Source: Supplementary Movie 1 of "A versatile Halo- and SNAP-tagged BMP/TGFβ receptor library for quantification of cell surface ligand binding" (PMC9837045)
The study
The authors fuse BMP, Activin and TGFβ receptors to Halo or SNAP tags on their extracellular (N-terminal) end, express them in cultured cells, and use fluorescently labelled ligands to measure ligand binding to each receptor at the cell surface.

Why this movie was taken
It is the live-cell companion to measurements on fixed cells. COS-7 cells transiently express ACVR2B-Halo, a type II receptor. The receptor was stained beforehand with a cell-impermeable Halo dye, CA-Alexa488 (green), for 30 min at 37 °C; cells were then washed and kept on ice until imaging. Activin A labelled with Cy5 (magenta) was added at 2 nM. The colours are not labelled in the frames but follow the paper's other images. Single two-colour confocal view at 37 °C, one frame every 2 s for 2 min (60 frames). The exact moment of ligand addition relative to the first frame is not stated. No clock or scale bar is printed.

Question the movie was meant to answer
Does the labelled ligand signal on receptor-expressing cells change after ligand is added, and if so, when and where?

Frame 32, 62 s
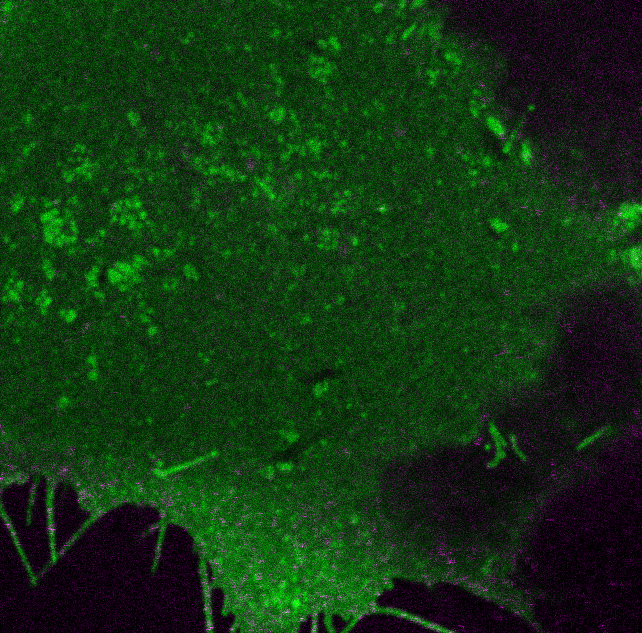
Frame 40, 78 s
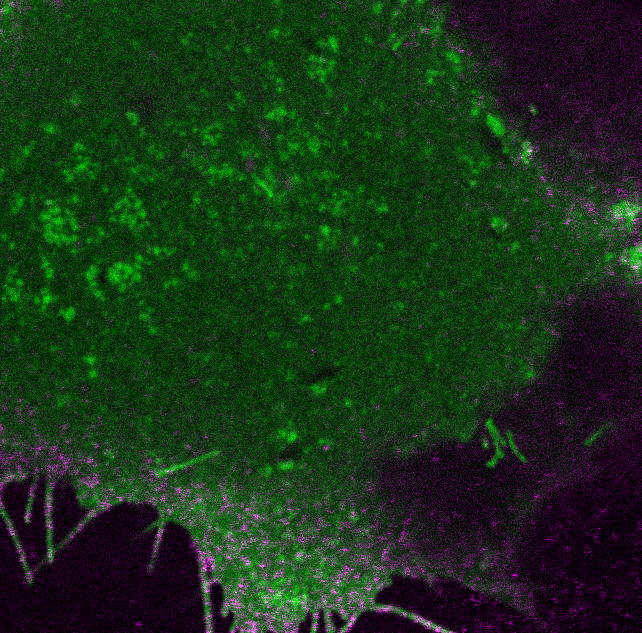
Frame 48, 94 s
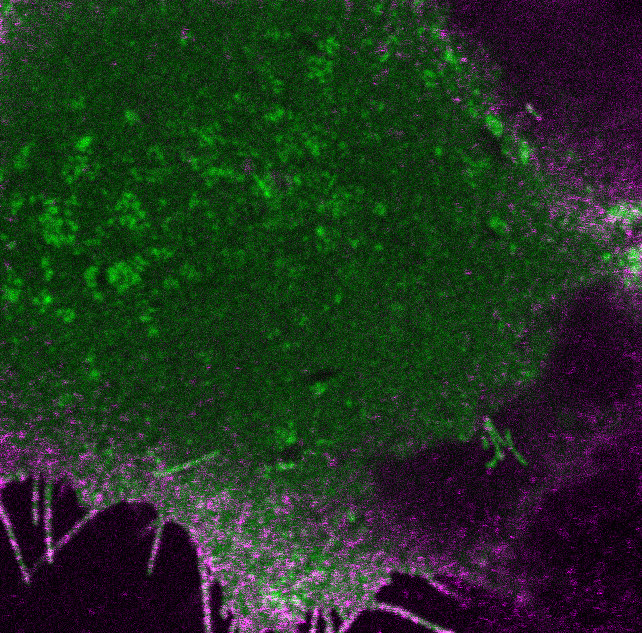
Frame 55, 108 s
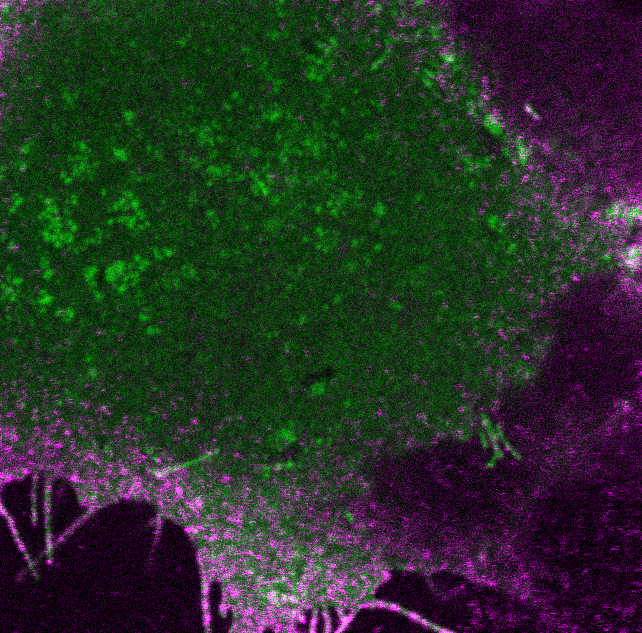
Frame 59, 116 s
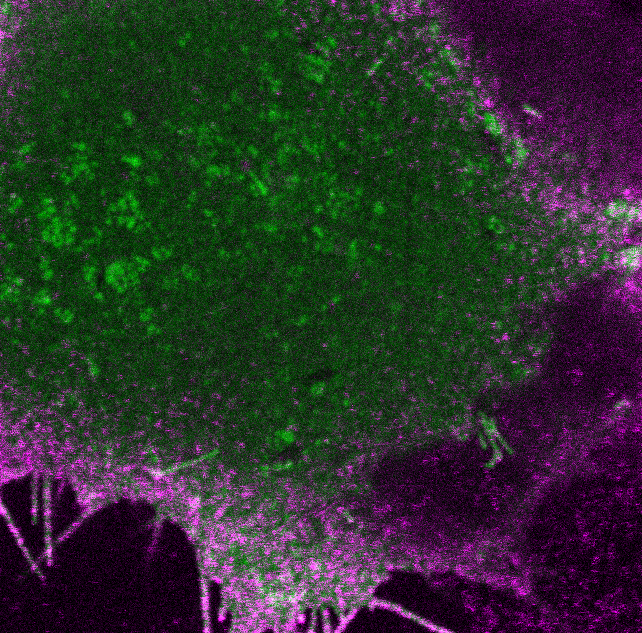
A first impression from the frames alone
A receptor-poor marginal strip becomes one of the most ligand-rich parts of the cell. This strip has visibly less ACVR2B than the lamella from the first frame, yet by 78-118 s its Cy5 is among the densest, and Cy5 reaches further toward the cell body there than beside the rod. Ligand is therefore not proportional to tagged receptor. If supply is limiting, fewer receptors should let the front penetrate deeper and reach higher occupancy, which makes this a built-in test of the capture model (inference). Untagged receptor, a co-receptor, sticking, or a neighbour's membrane in the section could also explain it.

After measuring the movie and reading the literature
Receptor-poor margin binds less ligand, not most
In one cell, a margin strip with about half the tagged receptor of its neighbour gathers more ligand per visible receptor in its outer ring, but less ligand in total, and the ligand does not reach further under the cell there.

This is one strip in one cell, and the cause cannot be tested: there is no competitor, membrane dye, z-stack or second movie. The one prediction that could be tested, that ligand reaches further where receptor is sparse, mainly came out against the first reader's idea.

Ligand enters from the cell's free edges. Cy5 rises at about 62 s on the lower lamella and 66-68 s along the left and rod margins, then moves inwards, while the body stays almost unlabelled (late gain 6 against 114 in the lamella). The left strip does have about half the lamella's tagged receptor, from the first frame. It does not become one of the most ligand-rich places. At matched depth it gains 83.5 units, against 98.8 in the adjacent margin and 121.2 at the lamella margin, and is lowest of the three at all three times. It looks magenta because there is little green under it.

What survives is a ratio. In the outer ring Cy5 per green is 1.66, against 1.14-1.24 at adjacent margins and 0.95 in the lamella. Near the rim, ligand rises more slowly than receptor (exponent 0.4-0.6), becoming proportional at 40-60 px.

Penetration is not greater. Measured from the nearest margin segment, the strip's front is as shallow as the rest or shallower at every threshold and time. Column-wise measures favoured the claim in the faint late tail and in decay length (rho -0.59), but segment assignment does not reproduce this. Two other margins of the same cell with equally low green, both beside other cells, have ratios of only 0.72 and 0.42. Sparse receptor is therefore not enough; local access matters, or those margins are supplied differently.

Binding without visible tag is a tempting explanation, since three low-green regions gain 19-25 units and medium gains 4. The paper's own untransfected cells speak against it: they are almost dark with Activin A-Cy5, and subtracting a uniform background does not restore proportionality. The strip's green also flickers more than elsewhere and its filopodia fade in and out, which fits a margin leaving the focal plane and underreporting receptor. That is inferred, not measured. I favour uneven access plus optical loss of green, at about even odds.

The paper displays the rim-first pattern in Supplementary Fig. 4 and population correlations with a non-zero fit at low receptor, but never discusses the strip. Edge-inward capture is known at tissue scale for BMP4 (PMC6778081). What remains is a modest local ratio in one cell.

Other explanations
1. Supply-limited capture (about 20% as main cause of the excess). For: sublinear Cy5 at the rim; no plateau; Cy5 unrelated to green within the strip (rho 0.07, n=32 tiles); column decay lengths. Against: segment depths not greater; equal-green margins elsewhere have low ratios, though their supply may differ; darkest strip pixels gain less (74.0) than brightest (85.8). 
2. Binding that does not need visible tag: endogenous receptor, unstained receptor, co-receptor, sticking (about 20%). For: 3 of 3 low-green regions (green 0.5-10) gain 19-25 units, medium 4. Against: the paper's untransfected COS-7 cells show almost no Activin A-Cy5 (Supplementary Fig. 10b; Supplementary Fig. 5c; ACVR2B about 84-fold in the text), whereas here these regions reach about a fifth of the lamella, so they may be weak expressers or signal on the substrate. Removing 25 units leaves the rim exponent at 0.53 [0.34-0.73] and drives the 40-60 px exponent to 1.77, so a uniform offset does not fit. 
3. Extra edge outside the field (about 5%). For: upper-left corner gains 71. Against: left border at y 190-280 gains only 7-9. 
4. Another cell's membrane over or under (about 5%). No outline seen; not excluded. 
5. Bleed-through or saturation: unlikely; pre-ligand Cy5 is lower on the lamella (12) than in medium (18).

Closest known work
PMC9837045 (source, opened): same movie; imperfect ligand-receptor correlation across ROIs with a non-zero fit at low receptor. Left as new: only the within-cell rim ratio, in one cell. 
PMC6778081 (opened, passages; nearest in mechanism): BMP4 entering a narrow space at an epithelial edge is captured by basolateral receptors, giving an edge-inward gradient. Same principle; tissue scale, modelled and read through signalling, not ligand under one cell nor receptor-density dependence. 
PMC8895951 (abstract only): blocking antibody binding transiently deepens tumour penetration. Same inverse capture/depth idea; not shown here. 
PMC7029874 (opened, passages): mature activin B did not bind heparin; the pro-region did. Gives no support for heparan-sulfate sticking, but does not test activin A. 
PMC5823863 (abstract only): local ligand concentration at membranes differs from bulk. 
Searches 13, 14, 16, 17, 20, 28 found no closer paper; title/abstract search of open papers only.

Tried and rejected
First mask (12-px closing) mixed filopodial gaps with cell; replaced by an opened mask. A uniform tag-independent background as the main cause: demoted after opening the untransfected controls and because subtraction gives inconsistent exponents. Column-based deeper tail: not reproduced when pixels are assigned to their nearest margin segment. One segment (x=81) has no usable depth and the late mask loses some depths; those correlations rest on 5-8 neighbouring segments and are descriptive only. Bleed-through, saturation, drift and repeated frames rejected. A check failed on syntax; rerun as a check.

